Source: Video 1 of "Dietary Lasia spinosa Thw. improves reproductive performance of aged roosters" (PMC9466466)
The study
The authors fed 500-day-old Guangxi Partridge breeder roosters a basal diet with 0%, 2% or 4% LST rhizome powder (groups LST0, LST2, LST4) for a 7-day adaptation and a 37-day experimental period, and examined semen, testes, blood and testis gene expression.

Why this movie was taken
It is the representative sperm-analysis recording for the LST0 group (basal diet, no LST) at the end of the experiment. Semen was collected by abdominal massage and analysed with a computer-aided sperm analyser (HTM-IVOS II). It is a single greyscale panel; sperm appear bright on a dark grey background. No fluorescent marker is described, and no tracks, labels, clock or scale bar are visible in the frames supplied. Frame interval and scale are not stated. The captions of Videos 1 to 3 all say LST0, although the text says they show each group; file order also points to LST0 here.

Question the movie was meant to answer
How do sperm from aged roosters on the basal diet move, and what share of them move at all?

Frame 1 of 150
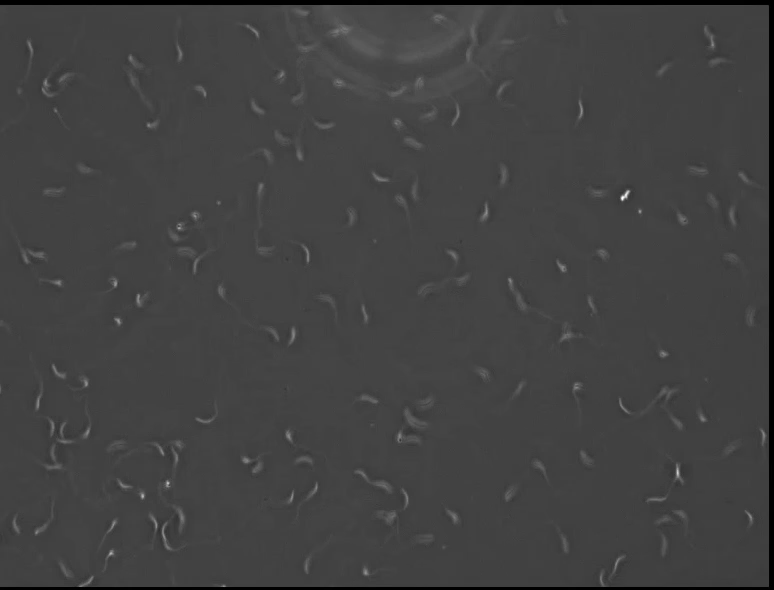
These are ejaculated rooster sperm, diluted into a thin layer so that each cell can be tracked. A fowl sperm is a slender cell: a curved, cylindrical head carries condensed DNA behind a small acrosome, followed by a short midpiece of mitochondria and a long flagellum. Dynein motors burn ATP to slide the axoneme's microtubules, and the resulting bending waves push the cell forward. In the hen, that propulsion helps sperm pass the vagina and reach the storage tubules. In older roosters, motility commonly declines, often alongside oxidative damage to lipid-rich membranes and mitochondria; this basal-diet recording gives the reference against which LST feeding is compared.

Roughly a hundred or more sperm are spread through the field, mostly single, with loose clusters where cells cross or touch. Bright crescents mark the dense heads, while the thin flagella show only as faint trails on some cells. Heads point in all directions, so no common orientation is evident. Some are crisp and others broad with doubled edges, which could mean movement during exposure or a position outside the focal plane. A few compact, bright spots may be heads seen end-on or damaged cells. One frame cannot separate swimming from immotile sperm; displacement in later frames must do that.

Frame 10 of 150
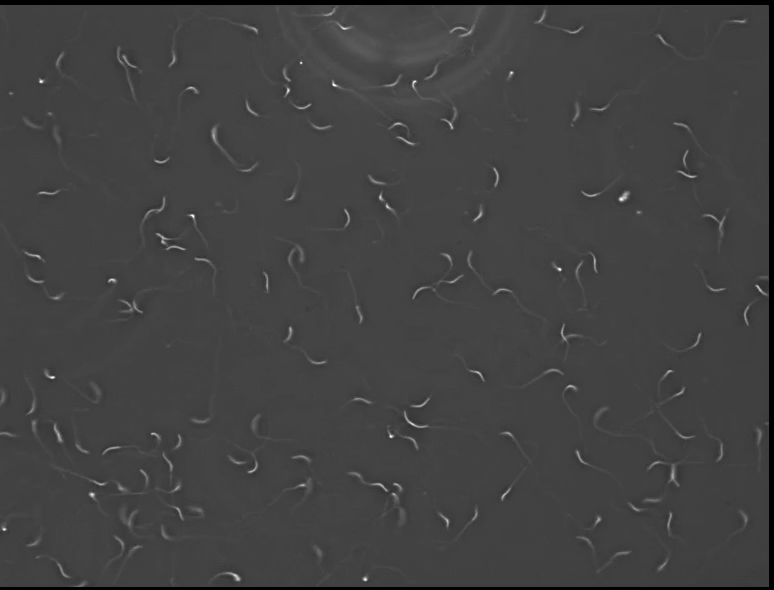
The sperm now separate into cells that travel and cells that stay put, so at least part of this aged rooster's ejaculate has working flagella. Many heads have moved, turned or changed neighbours, especially in the crowded groups, and in different directions while other cells hold position. That rules out simple fluid drift and fits dynein-driven swimming. One sperm near the left edge swings its head around with little net advance, so its axoneme is probably active without producing useful progress. By contrast, a hook-shaped sperm with a long, straight tail keeps its place and posture, as do several others. These may be dead, short of ATP, or alive but stuck to the glass, and position alone cannot tell which.

The doubled outlines in the first frame were mainly defocus, since they sharpen on stationary cells too. Some compact bright spots come and go, probably as heads tilt or roll. The interval is too short to estimate the motile share.

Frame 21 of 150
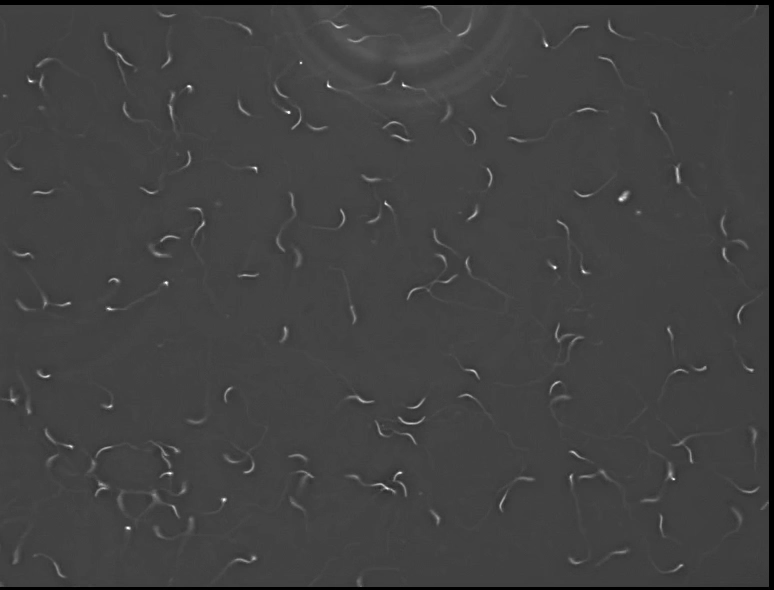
Alongside the swimmers, many sperm with unchanged shape and heading now slide slowly together in one direction, by less than a head length, so weak flow is carrying them. They are therefore probably floating and immotile, without effective axonemal bending, which corrects my suggestion that still cells may be glued to the glass. One small hooked sperm in the left half stays put while drifting cells pass the same period, so it is likely attached.

Against that drift, active cells differ in how well they use their beat. A crossed pair in the left half draws apart within a few frames, whereas two nearby sperm keep swinging their heads through large angles with little net travel. Their dynein motors probably still have ATP, but an asymmetric wave or a partly tethered tail would waste the thrust. The lower-left group rearranges into an open ring, which looks like chance crossings rather than lasting agglutination.

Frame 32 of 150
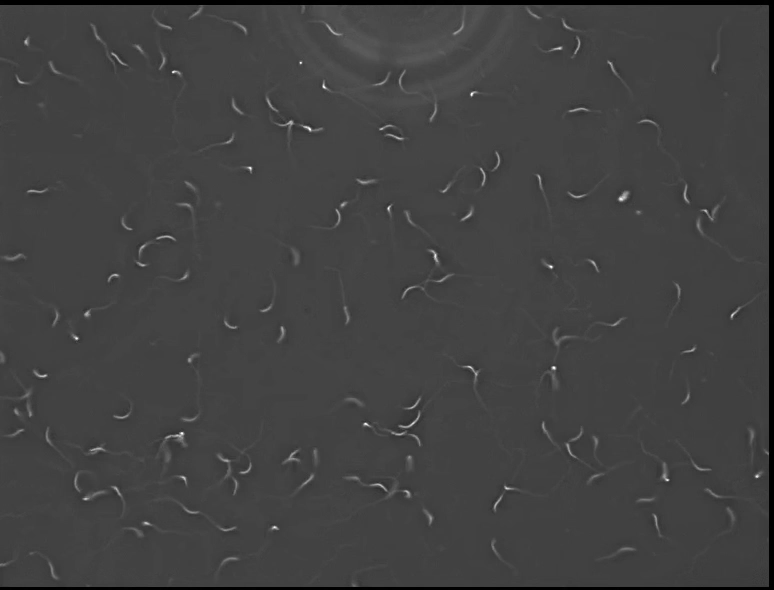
The swimming sperm drive their heads with a beat that leaves the plane of the slide, so propulsion here is three-dimensional. In the left half, two sperm whose tails overlap swim apart, nearly doubling the gap between their heads, and each head alternates between a crescent and a compact bright spot. One nearby cell advances about two head lengths on a fairly steady course with the same flashing. The likely cause is rolling or tilting that brings the curved head end-on; this corrects my earlier suggestion that such spots might be damaged cells, at least for these swimmers.

The lower-left ring breaks up as its members swim off separately, supporting chance crossing over membrane-bound agglutination. Just above it, another sperm turns its head through a large angle for little net advance, probably from an asymmetric flagellar wave. Inert cells keep drifting slowly together, while the small hooked sperm stays attached, so this ejaculate still mixes progressive, turning and immotile cells.

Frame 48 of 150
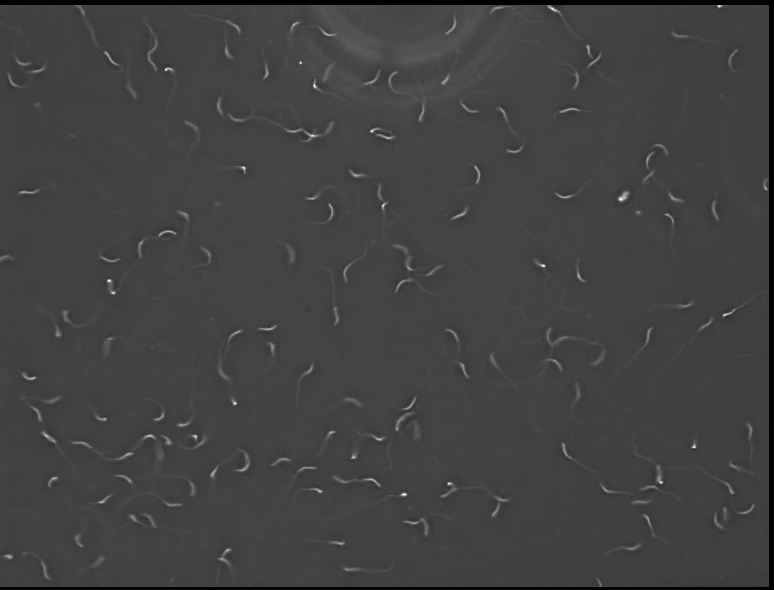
The motile sperm keep swimming and reshuffling, while the inert ones are still carried sideways together by less than a head length. The standstill is not flagellar arrest: from frame 37 to 47 every swimmer holds exactly the same pose and even the passive drift stops, so one image is being repeated. Only the display stood still, because at frame 48 the inert cells have moved on by about a quarter of a head length, as much as they drift in about ten ordinary frames. The cells therefore went on swimming unseen, and the swimmers' large jump into frame 48 is lost time and not a burst of speed.

Before that pause, active cells change place and posture within a few frames, as expected if their dynein motors still have ATP. In the lower left, two curved heads come to face each other as an open ring, which is gone after the pause, while the star of sperm near the upper middle disperses. Both look like chance crossings. By contrast, two crescent heads just below that star stay paired and drift as a unit, so they are probably immotile, and possibly adherent.

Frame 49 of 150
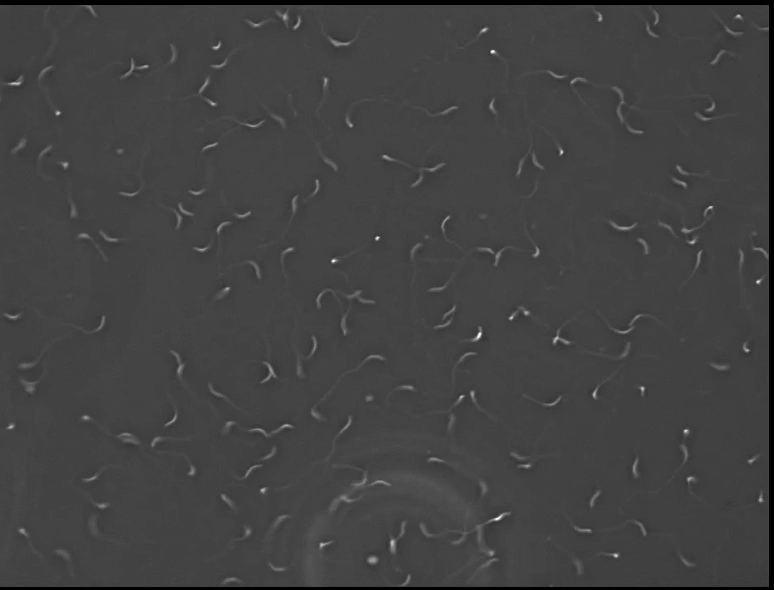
These are different sperm from the same ejaculate, so nothing in this step is a response by the cells. Between two consecutive frames every head changes place, including the attached and drifting cells that had barely moved before, and no swimmer could cause that. The recording has almost certainly cut or moved to another part of the chamber, as sperm analysers commonly do because sperm spread unevenly and one field is a poor sample. The individual histories end here, and the slow drift and attachment described earlier apply only to the first field.

The new field holds sperm at a broadly similar density, again mostly single, with curved heads pointing every way and small groups of two to four crossing cells. There is no large clump, which weighs against widespread agglutination. Compact bright heads beside crescents fit the varied tilts seen before, but one frame cannot show which flagella are beating, so the motile share here awaits later frames.

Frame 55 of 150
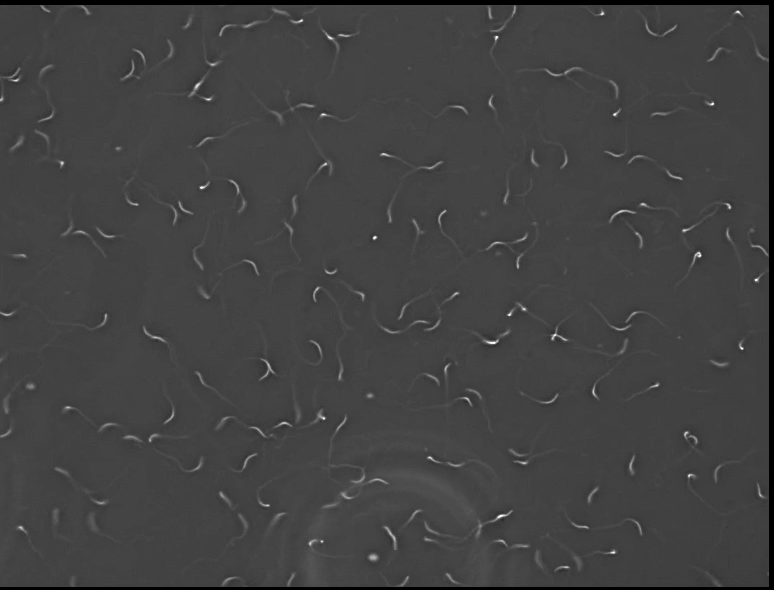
In the new field, sperm again divide into progressive, turning and non-advancing cells, so the mixture is a property of this ejaculate and not of one spot in the chamber. A three-cell group just left of centre shows this. One sperm glides away on a nearly straight path and another leaves at an angle, each covering about two head lengths, while the hook-shaped third keeps its place. The group was therefore a crossing rather than adhesion.

Another sperm, at the rim of the lower ring-shaped shadow, steers smoothly through about a right angle as it advances. That suggests a sustained but asymmetric flagellar beat. A nearby sperm just below centre instead flips its head between crescent and compact spot almost in place. Its axoneme is probably active, with a stuck tail or poor waveform wasting the thrust.

Many crescents hold their posture and are carried slowly in the same direction and at the same rate as the inert cells of the first field, about a quarter of a head length in ten frames, while a round body stays fixed. The same weak flow therefore runs through this part of the chamber, and these cells are probably floating without an effective beat: dead, quiescent or short of ATP.

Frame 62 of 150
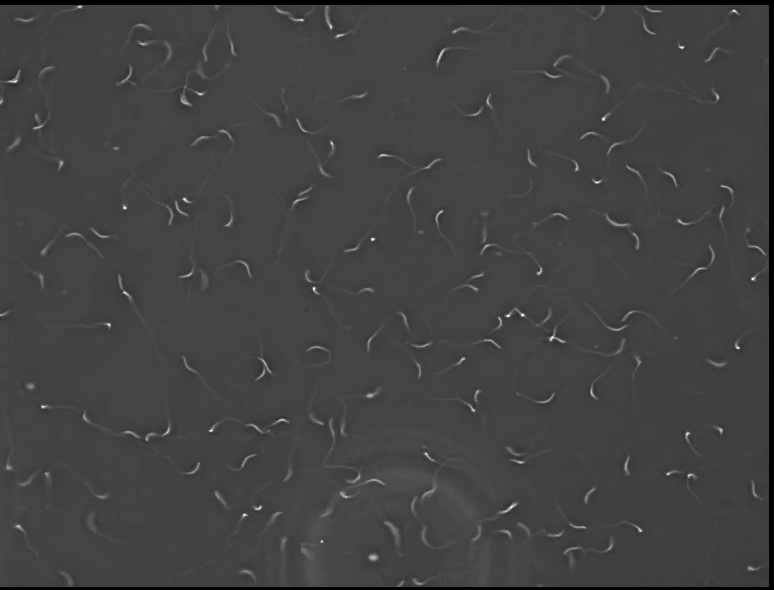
The sperm in this second field keep the roles they had, so over these few frames the split looks like a stable difference between cells. Within the group of three just right of centre, two sperm swim off steadily in diverging directions while the third keeps its place. In the left half, another moves about two head lengths on a nearly straight course, its tail trailing behind, as expected of a fairly symmetric flagellar wave.

A pair of upright crescents right of centre shows wasted thrust: one swings its head widely with little net travel, while its neighbour holds its posture. Sharing the same fluid, they probably differ in axonemal activity or in being tethered.

Not all contacts break up. The star right of centre and the cells beside it keep their arrangement, so these are probably immotile cells, overlapping or stuck together. A compact spot near centre never opens into a crescent, so unlike the flashing swimmers it is probably a dead cell or debris.

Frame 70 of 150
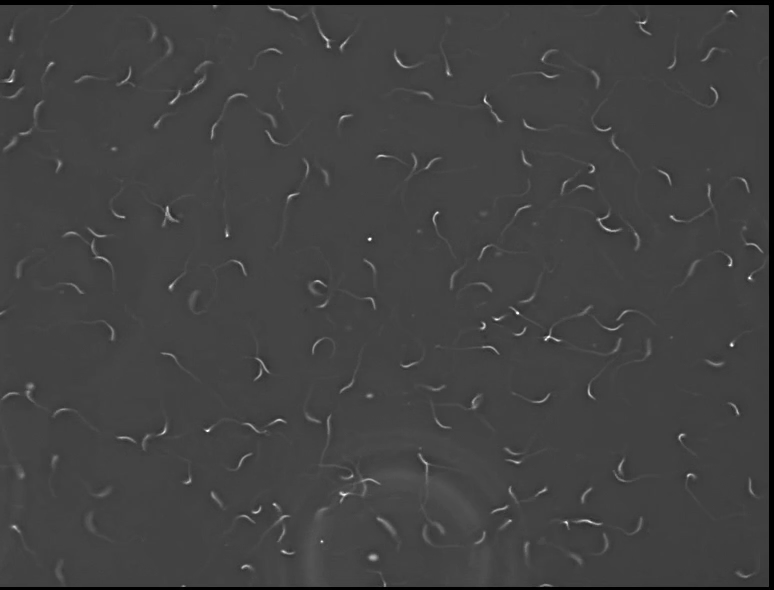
The progressive sperm keep a steady pace, so their axonemes are probably beating without interruption. Below centre, one sperm glides away from a round body it had overlapped, covering about three head lengths on a nearly straight, even course. The body stays behind and shows no flagellum, so it is probably debris or a rounded cell, and it does not drift, so it is attached. Another sperm swims down past a V-shaped, non-advancing neighbour without carrying it along, which again fits crossing over adhesion.

Left of centre, an apparent loop forms where two sperm overlap. The hook-shaped sperm from the earlier group of three has its head end-on as a spot, a second sperm closes on it, and the hooked head then opens into an arch above its blurred neighbour. The hooked cell stays in place but changes posture, so it is probably alive and held or beating poorly. Just below it, another sperm with an arched head turns slowly on the spot.

The star right of centre persists, but the cells just beside it rearrange. I was therefore wrong to call that whole group immotile; only the star's core still fits that reading. Other non-advancing cells shift together by a small fraction of a head length, so the weak passive flow persists.

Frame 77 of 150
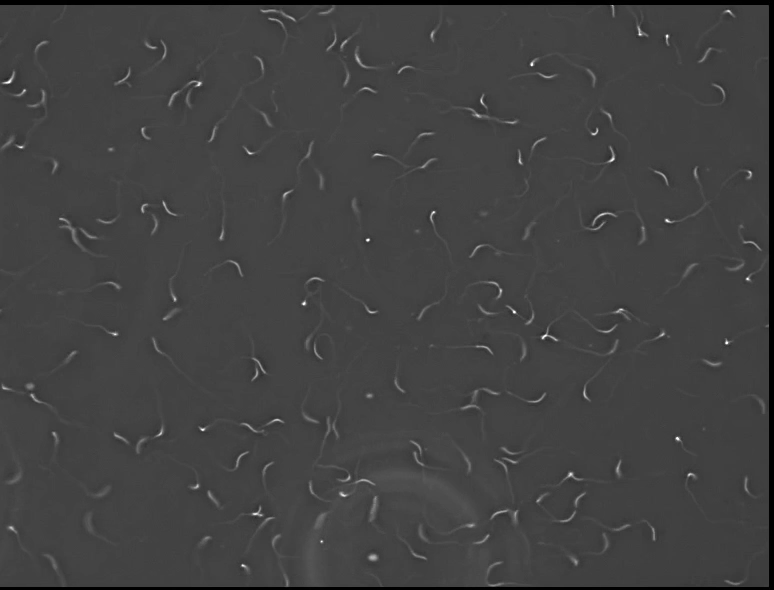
Crossings keep forming and breaking because progressive sperm run through a population of cells that are not advancing. Above centre, the middle member of a three-cell group moves off by about a head length while its two neighbours keep their places. In the left half, a tight star loosens into separate heads within a few frames, so neither group was firmly agglutinated.

Right of centre, one sperm climbs nearly four head lengths at an even pace, passing a small crescent that hardly moves. Such steady progress needs uninterrupted dynein activity and a wave that averages out nearly symmetric. Another covers more than three head lengths past the compact spot above centre and blurs as it goes, probably because it changes depth. The spot only creeps along with the inert cells and never opens, which still fits debris or a dead cell.

Farther right, two overlapping crescents change shape without separating. At least one is therefore probably beating, perhaps with its tail held. The star's core remains fixed.

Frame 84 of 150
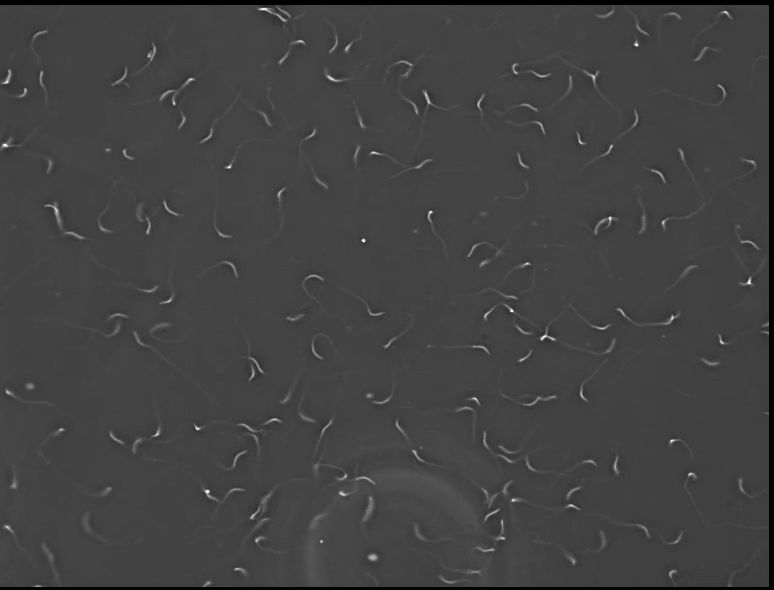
The progressive sperm keep redistributing while the non-advancing ones act as fixed landmarks, so no change in the mix of motile and inert cells is evident. Above centre, two crossed sperm separate; one swims off and crosses another sperm that has come up from below, while the short upright cell beside them hardly moves. Right of centre, a sperm glides about three head lengths and sharpens as it comes alongside a stationary crescent. It is probably rising or sinking into focus, and the crescent is not displaced.

The two overlapping crescents farther right keep changing their angle, from parallel to crossed and partly back, without parting. That strengthens the case that at least one beats while held, possibly by its tail.

Left of centre, the hook-shaped sperm parts from the cell that had overlapped it. Just below it, another sperm has its thin tail curled back towards its arched head, closing a loop that keeps its shape throughout. A steadily curled flagellum would be expected of an axoneme that is not beating, although a quiescent live cell could look the same. The star's core also holds its posture.

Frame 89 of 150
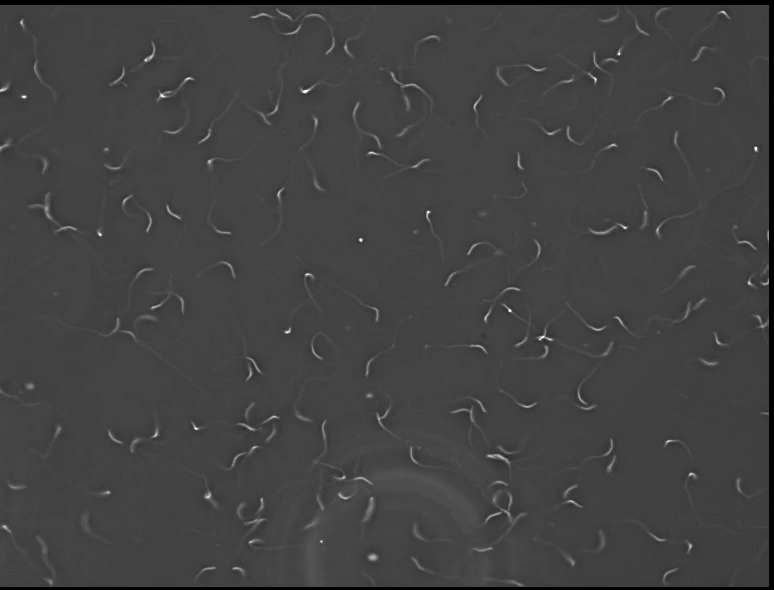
Some sperm beat vigorously without going anywhere, so a motile flagellum here does not guarantee progress. Just below centre, a sperm with a long, straight tail flips its head between two bent postures and back again while staying in one place. Its dynein motors are therefore probably working, with the tail perhaps stuck to the glass; with few frames per swing, the beat rate cannot be read. Right of centre, another head passes through an end-on spot and reopens as a crescent turned through a large angle, with little net advance. The hook-shaped sperm left of centre, which also stays in place, narrows from an open arch to an end-on spot as its head tilts, so it too is probably active.

Progressive cells do convert their beat into travel. One sperm slides steadily out from under an arched neighbour, which holds its shape. Another, below centre, advances one to two head lengths.

The two overlapping crescents farther right switch from an arch to a shallow line, still together, again suggesting a held, beating cell. The star's core and the sperm with its tail curled into a loop keep their posture, which is compatible with immotility but does not prove it.

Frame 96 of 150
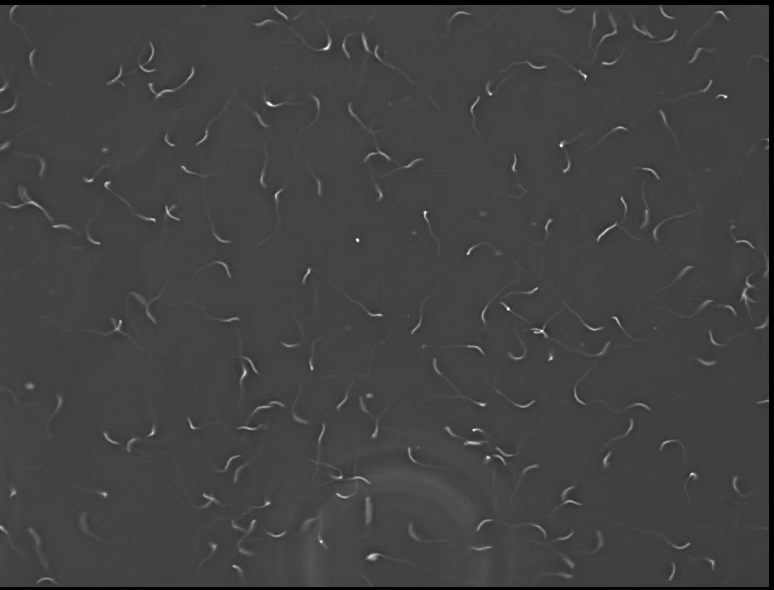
Some non-advancing sperm prove to be active cells. The looped sperm left of centre unwinds: within about six frames its thin tail swings out from beside the head and straightens, and the head passes from arch to crescent to a nearly straight line, without travelling. My earlier inclination to see it as an axoneme that was not beating was therefore wrong. It was more likely a live sperm with its flagellum held in a strong one-sided bend, which has now started to move.

Just above it, the hook-shaped sperm goes from an end-on spot to an arch and then to a nearly straight head in place. Nearby, another sperm turns from a compact spot into a crescent, and a third swings its head through several postures at the end of a straight tail; none makes much net progress. These cells could be held by the tail or have a wave too asymmetric for useful thrust.

By contrast, a sperm just right of centre glides steadily down and across by two to three head lengths, its tail trailing, while the long-tailed cell beneath it keeps its posture. The ring beside the lower shadow disperses within a few frames, again favouring chance crossings. The star stays together as swimmers pass it, although one of its heads opens from a spot into a small arch, so not all of it need be inert. Judging posture over a short interval would therefore undercount live cells.

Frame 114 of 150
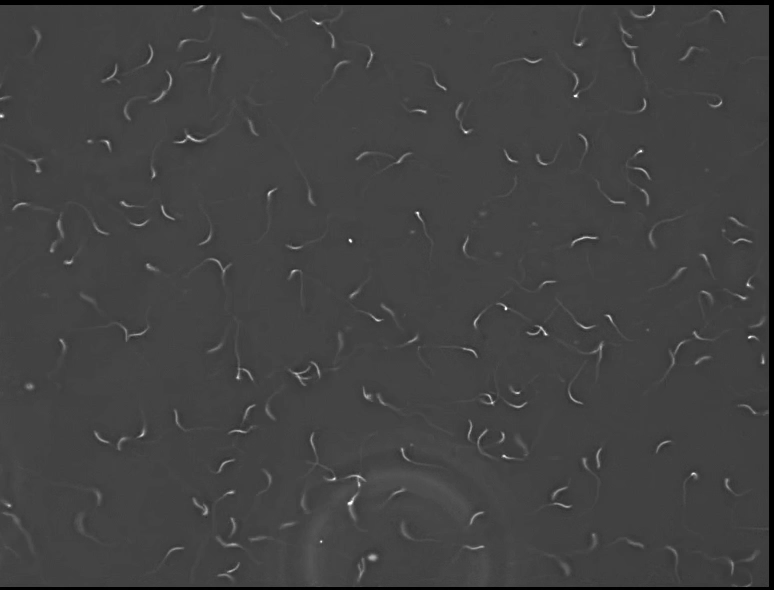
The sperm keep swimming and regrouping, and the standstill from frame 103 to 113 is not flagellar arrest. Every swimmer holds an identical pose and even passive drift stops, so an image is being repeated, as in the first field. At frame 114 the inert cells have drifted as far as in about ten ordinary frames, so the sperm swam on unseen. That explains why the swimmers have redistributed more than in a usual step, and individual paths cannot be followed across the gap.

The same field continues: the long-tailed sperm just right of centre and a trio in the lower left keep their postures, shifted only by the slow drift. Having held still while neighbours reshuffled, these cells are the best candidates for immotility. The star right of centre stays together but one of its heads opens a little further, and the hook-shaped sperm left of centre keeps its place while its head goes from end-on to arched and hooked, so neither is reliably inert.

Before the standstill, a crossed pair left of centre bows into an arch and then opens out. Afterwards, a tight cluster has formed nearby, probably by chance crossing. A broad, upright sperm that had held still at the lower shadow is no longer in place, so brief stillness is weak evidence of a dead cell.

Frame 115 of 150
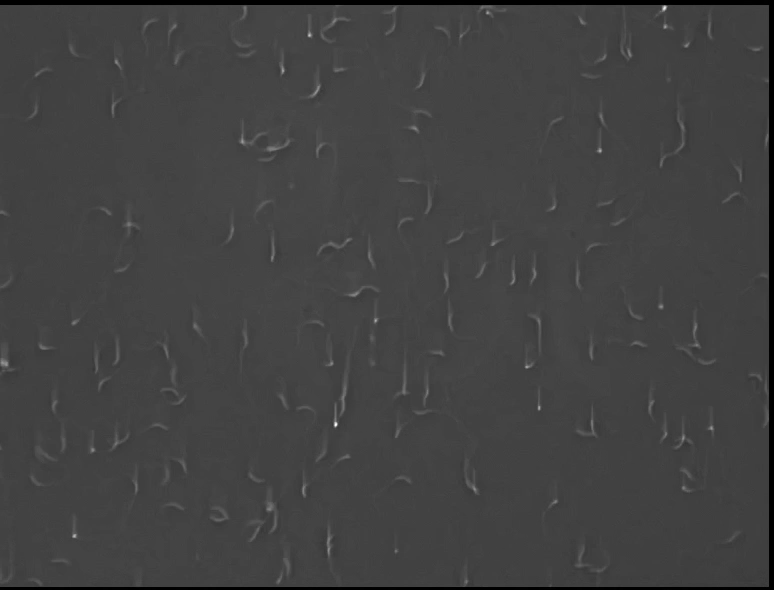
These are a third set of sperm from the same ejaculate, brought in by a move to another part of the chamber, so the step says nothing about how any cell responded. Every landmark of the second field, including the star's core, the hook-shaped sperm and the long-tailed cell, vanishes in one frame, which no swimming could achieve.

The sperm have not lined up with a current either. Nearly every cell, even the compact spots, carries a streak in the same direction, most likely because the chamber was still moving during the exposure; these streaks are not flagella. This strengthens my earlier reading that the change at frame 49 was a switch of field.

Beneath the smear, curved heads still point in varied directions, at a broadly similar density and mostly single, with only small groups. No large agglutinated mass is evident. Which of these cells are beating cannot be judged until the image steadies.

